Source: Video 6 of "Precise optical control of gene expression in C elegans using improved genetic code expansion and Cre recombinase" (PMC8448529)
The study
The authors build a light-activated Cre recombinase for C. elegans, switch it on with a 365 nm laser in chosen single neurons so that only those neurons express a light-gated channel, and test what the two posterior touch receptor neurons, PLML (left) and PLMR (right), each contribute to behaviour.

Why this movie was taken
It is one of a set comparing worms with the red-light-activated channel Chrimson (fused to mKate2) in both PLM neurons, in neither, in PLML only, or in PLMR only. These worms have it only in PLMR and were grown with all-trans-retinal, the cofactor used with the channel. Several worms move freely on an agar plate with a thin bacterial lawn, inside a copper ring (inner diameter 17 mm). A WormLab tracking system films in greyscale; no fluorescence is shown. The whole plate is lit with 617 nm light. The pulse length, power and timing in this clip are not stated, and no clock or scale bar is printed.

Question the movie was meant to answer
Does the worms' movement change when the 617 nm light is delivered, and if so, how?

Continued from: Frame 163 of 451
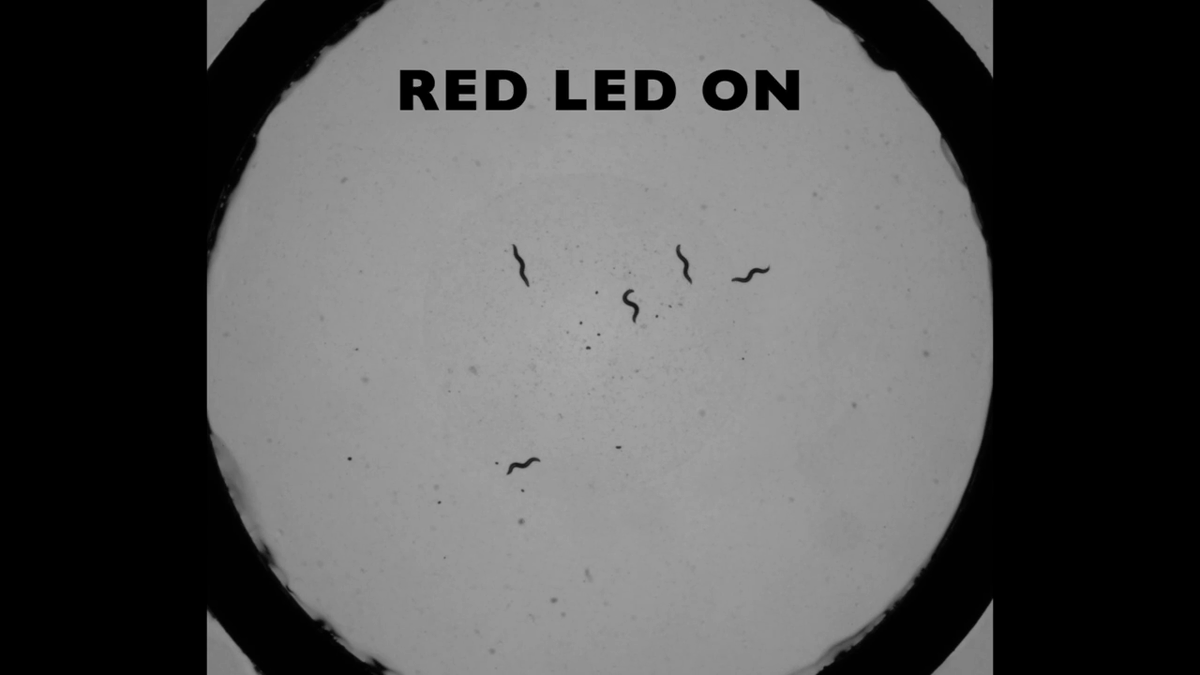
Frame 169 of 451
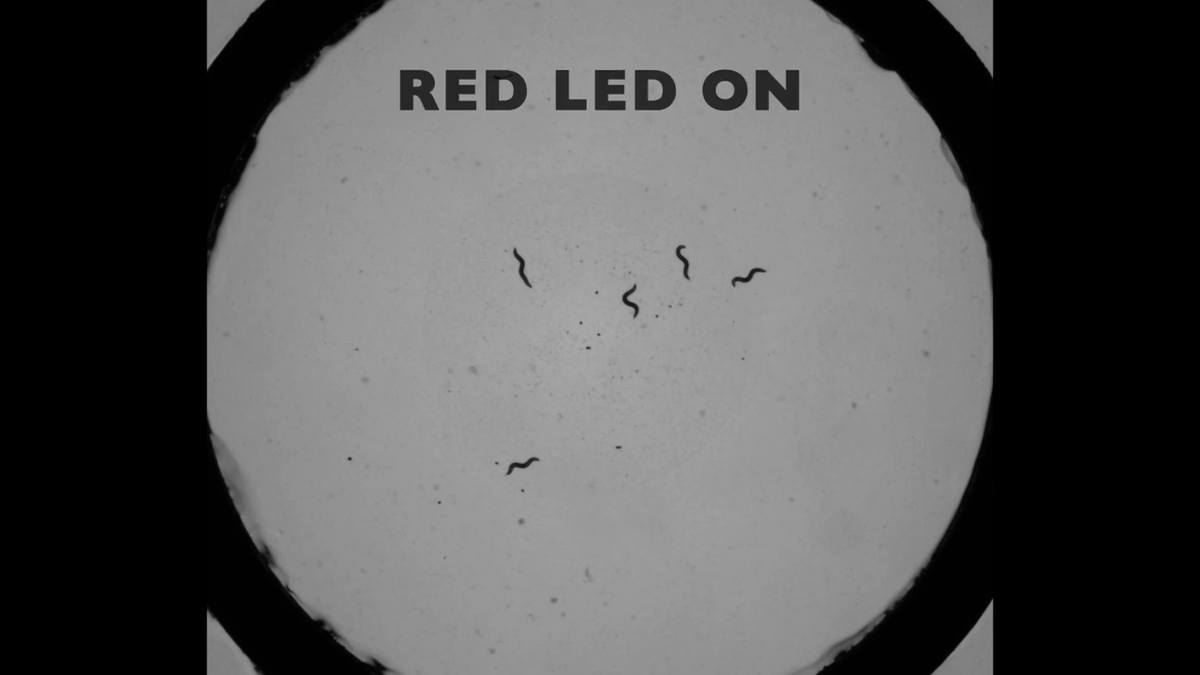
Forward crawling is now established in four of the five worms, so exciting PLMR alone may be enough to drive it. Each slides headfirst along its own axis, in different directions. Three do so with re-bending heads: the central worm swings its hooked head outward as its main bend deepens farther back, its right-hand neighbour curls a new hook, and the outermost worm bends its leading tip. The left worm slides with little change of shape. The fifth slips back only a few hundredths of a body length, toward its probable tail.

The four advance by about six to eleven hundredths of a body length over two refreshes of the view. At baseline, covering a tenth took the creeping worms about 45 frames or more. The onset is shared, and the central worm has joined slightly later than the other three. This fits PLMR recruiting PVC and the forward motor neurons, so that bends start at the head and pass backward. A general light response remains possible, and the fading caption does not show that the light is off.

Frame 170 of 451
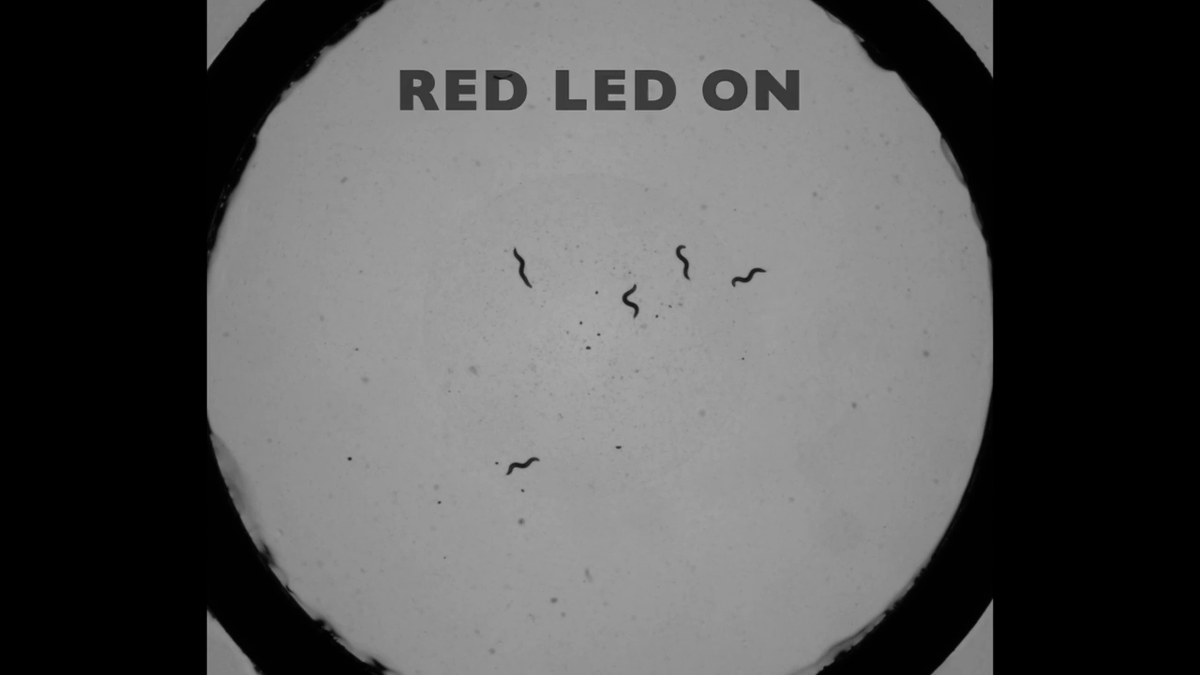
The worms show nothing new in this frame, which repeats the last camera image: the left, central and right-hand lawn worms keep the same positions and bends, including the newly curled hook, and the other two adults are unchanged. This does not mean that the forward circuit has switched off. The true motion between views is simply not sampled, so the crawl has to be judged from one refresh to the next.

The case for PLMR recruiting PVC and the forward motor neurons is therefore neither stronger nor weaker, and still needs bends that keep travelling. The fading caption uncovers the thin distant object again, slightly curved, but without visible movement it cannot be identified as a larva or used as a sixth readout.

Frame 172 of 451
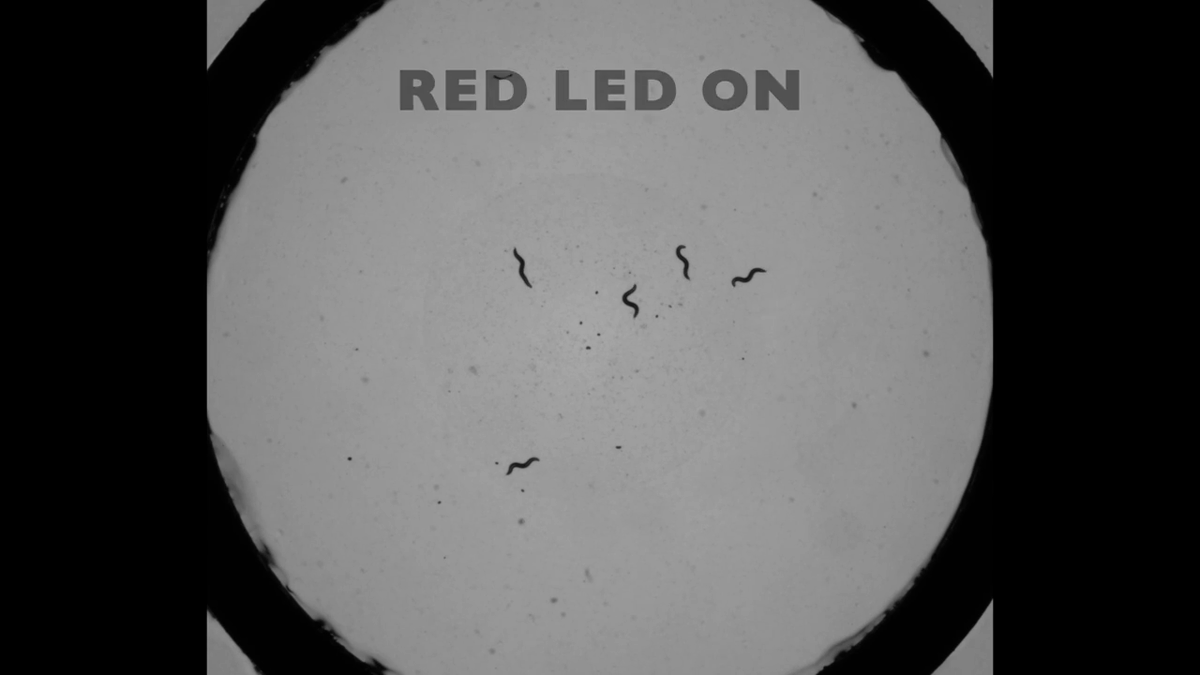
The worms are still in the same repeated view, so their apparent stillness is not a behaviour. All five adults, including the right-hand lawn worm with its new hook and the central worm with its deep bend, are shown at the same moment as before. The view has refreshed only once every four frames, with identical pictures between, both before and after the caption.

Separate animals would not stop and start their body waves together, and the steady refresh explains why they seem to. Because the refresh interval has not changed, there is no sign that a switch in playback rate produced the recent acceleration. It does limit timing: a response delay can be read only to within about four frames, roughly an eighth of a second if the countdown ran in seconds. Whether PLMR alone sustains forward crawling must be judged from bends that keep travelling over many refreshes.

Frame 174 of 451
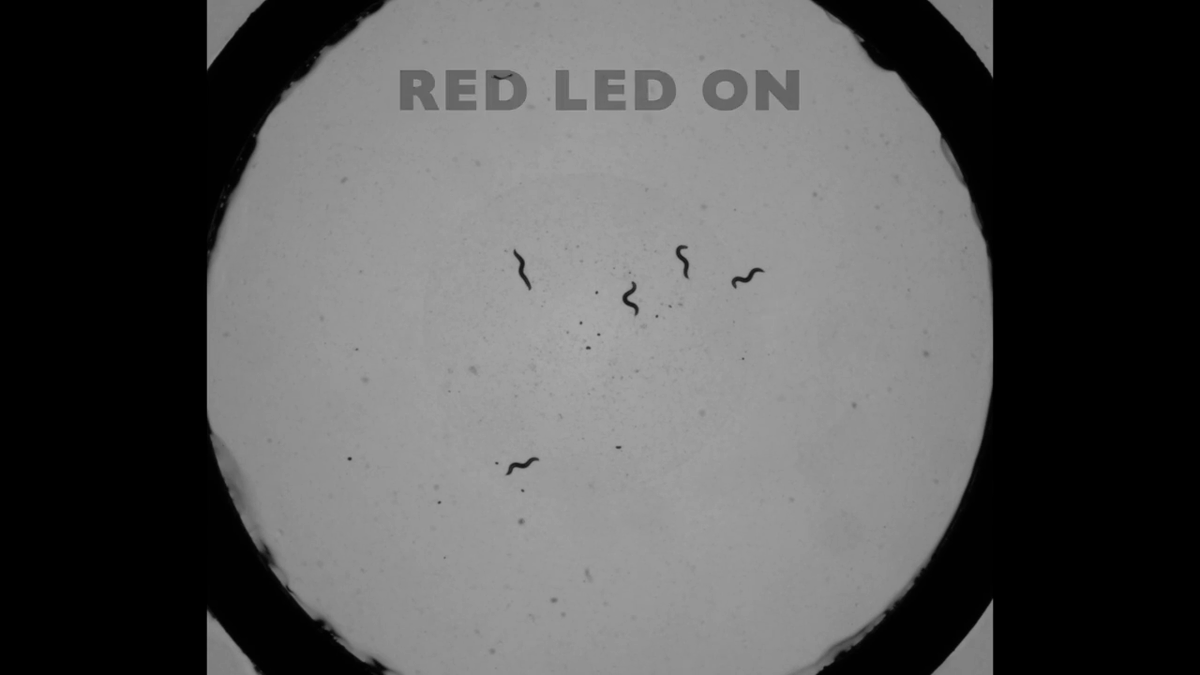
The worms continue the faster crawling that began a few frames ago, so the forward circuit is probably still engaged. Four of the five adults slide headfirst along their own axes by about three to six hundredths of a body length in one refresh: the left and central worms in nearly opposite directions, the central worm's right-hand neighbour following its hook, and the outermost worm back toward the lawn. The fifth scarcely changes. The central worm's head bends anew, and its neighbour's hook opens out, as expected if head bends feed a wave passing backward.

Each of the four matches or nearly matches its previous step, so the recent still frames were gaps in the view and not pauses. Sustained PLMR drive through PVC to the forward motor neurons would fit. A general light response is not excluded by these worms alone.

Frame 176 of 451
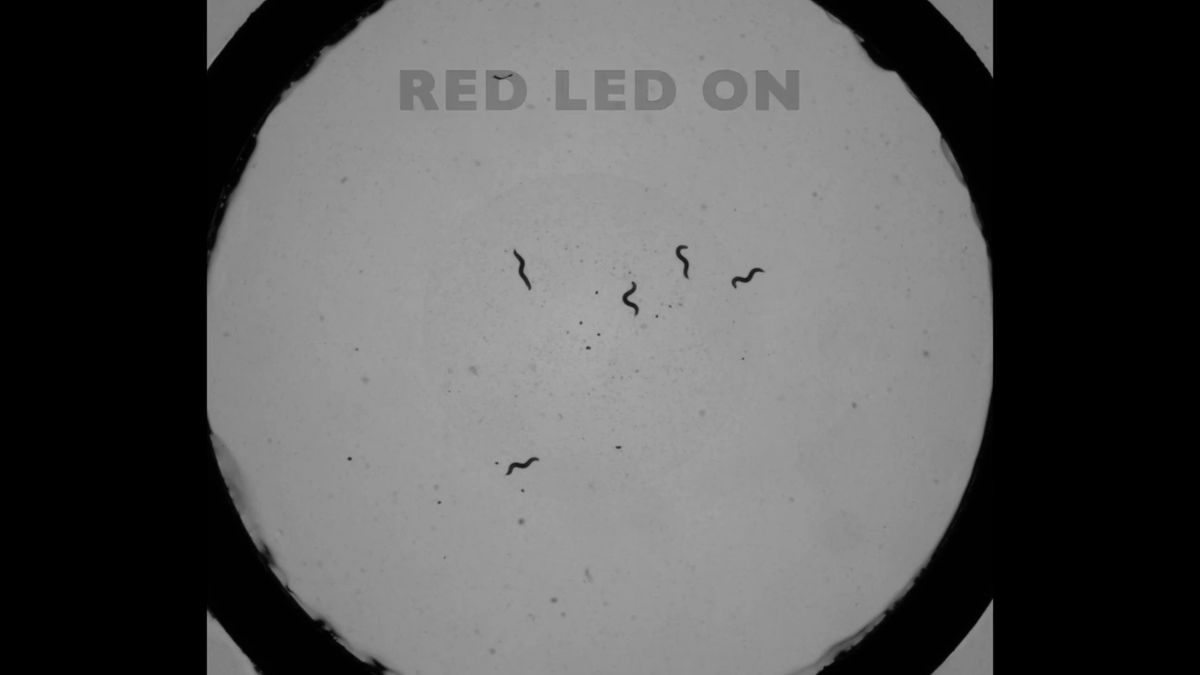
The worms show no new movement because this frame repeats the last camera image: all five adults, including the central worm with its deep mid-body bend and its right-hand neighbour with the part-opened hook, are seen at the same moment. It is a gap between refreshes and not a pause in the forward circuit. A real loss of PVC and motor neuron drive would be expected to let worms slow at different moments.

The interval therefore neither strengthens nor weakens the idea that PLMR alone is driving faster crawling. The caption's continued fading says nothing about whether Chrimson is still lit. The next shared step matters more: if the bends have again moved along the bodies by a similar amount, the faster crawl is being sustained.

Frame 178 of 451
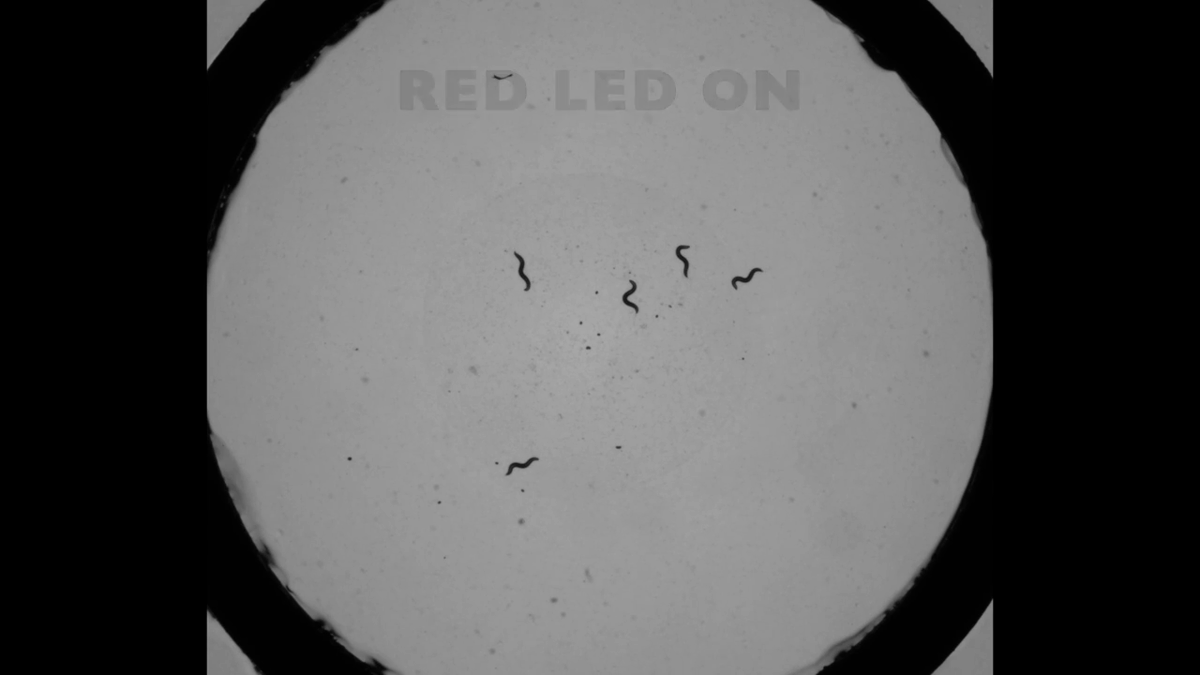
The worms keep crawling at the faster pace, so the forward circuit is probably still engaged. Four of the five adults again slide headfirst by about three to six hundredths of a body length, each in the direction it was already going, while the fifth barely changes. The left lawn worm is the most informative: its straight leading end curls into a new bend as the rest of its body slides after it. That end is also blunter and paler than the trailing one, so neck muscle is probably starting a new bend as the worm moves forward. The central worm and its right-hand neighbour likewise draw their tails along behind.

All the movement comes in one step, four frames after the last, as the regular image refresh predicts. Repeated headfirst advance in differently facing worms is what PLMR driving PVC and the forward motor neurons would produce. It does not exclude a general light response, which needs the no-Chrimson worms for comparison.

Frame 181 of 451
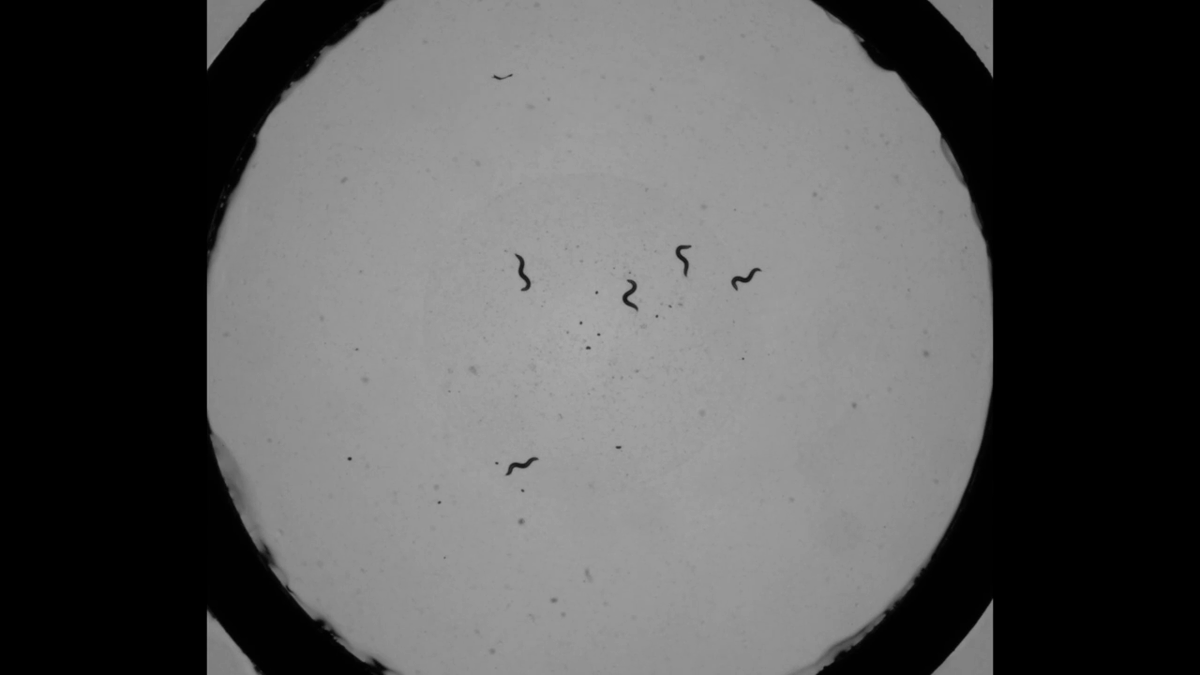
The worms keep crawling at about the same faster pace, so the forward circuit is probably still engaged. The left lawn worm's lower end curls further while its upper end is drawn down behind it, supporting the earlier reading that the lower end is the head: neck muscle deepens a new bend and the body follows. The central worm slides the opposite way, and its right-hand neighbour extends its hooked head while pulling its straighter tail along. The outermost worm inches back toward the lawn. The fifth hardly moves in this step, but its tiny slips since the caption all run toward its thinner, probably tail, end and now add up to about a twentieth of a body length, so it may be backing slowly.

Each step in the other four is about three to six hundredths of a body length, again in a single shared refresh. Movement that continues headfirst in several directions fits sustained PVC and motor neuron drive from PLMR, but is still not specific to it. The caption has gone, yet this does not show that Chrimson has closed. The thin object, now uncovered, remains motionless.

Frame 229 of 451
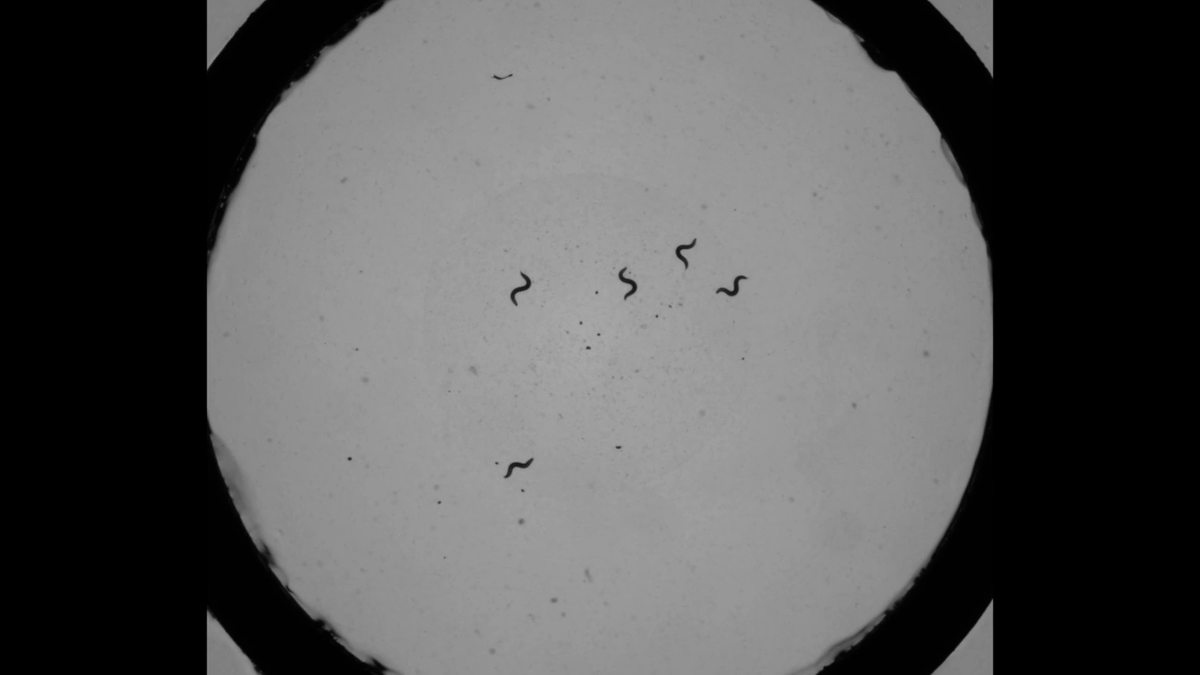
The worms are now crawling steadily, and four of the five slide headfirst along their own tracks. In the left and central lawn worms, a bend stays almost fixed on the agar while the body threads through it and the head forms the next one. Relative to the body, contraction is therefore passing from head to tail, as expected if forward motor neurons drive the muscle in sequence. The fifth worm differs: it slides about a tenth of a body length toward its thinner, probably tail, end, a slow partial reversal.

Along their tracks, the left and outermost worms each cover nearly half a body length in 48 frames and the central worm about two fifths. The left and outermost hold the pace they set just after the caption appeared, with no sign of decline. The central worm has slowed to a little over half of its early pace, and its right-hand neighbour to well under half, advancing less than a fifth of a body length. Fading PLMR drive, channel closure or food could explain the slowing, but none would by itself explain why only some worms slow. Light state remains unknown, and a response specific to PLMR still needs the no-Chrimson comparison.

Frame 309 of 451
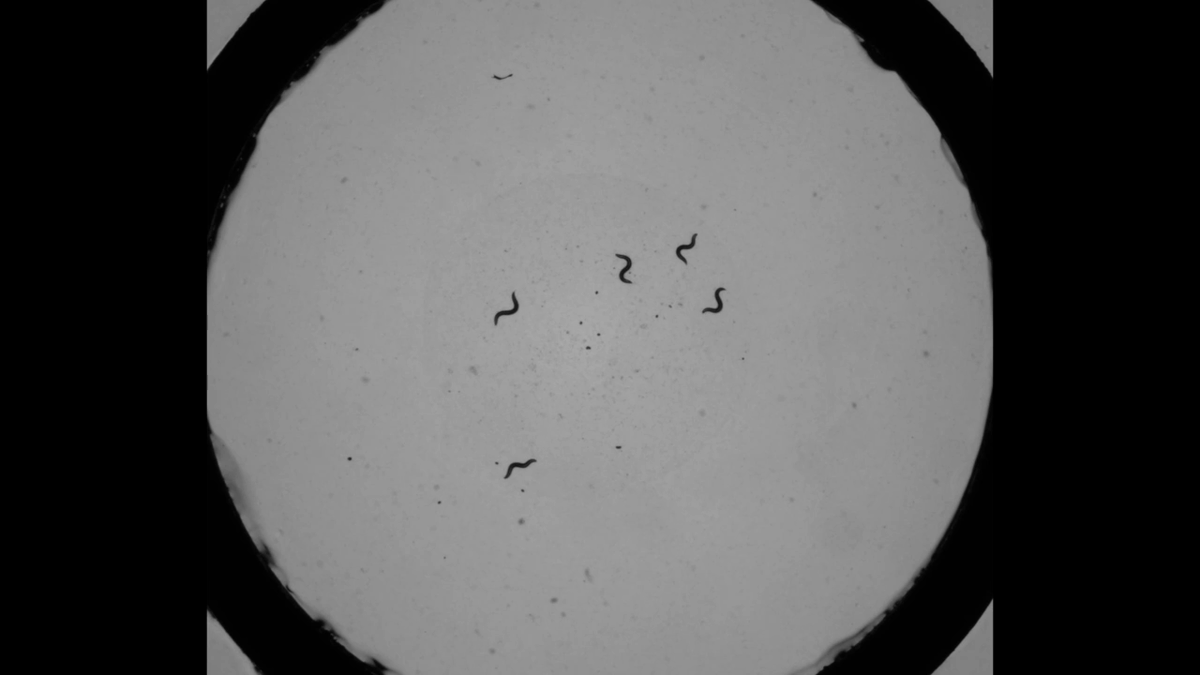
Forward crawling continues in three of the five worms, but the group no longer acts together. Along their tracks, the left and outermost lawn worms each cover about seven to eight tenths of a body length and the central worm about half. The outermost still holds its initial pace, the left is only slightly slower, and the central has eased further. In the left and outermost worms, the head swings first one way and then the other, and the rest of the body follows each bend. Neck muscle is probably starting alternating dorsal and ventral bends that motor neurons and body-wall proprioception pass backward. None of these three reverses.

The central worm's right-hand neighbour has slowed to about its baseline creep, though its head still moves. The fifth has stopped its slow backward slide and stays put. This spread fits individual circuits settling after a shared start, with PLMR's drive fading in some worms, but spontaneous on-food crawling could now account for much of the movement. With the light state unknown, continued motion is weaker evidence for PLMR than the earlier near-simultaneous onset.

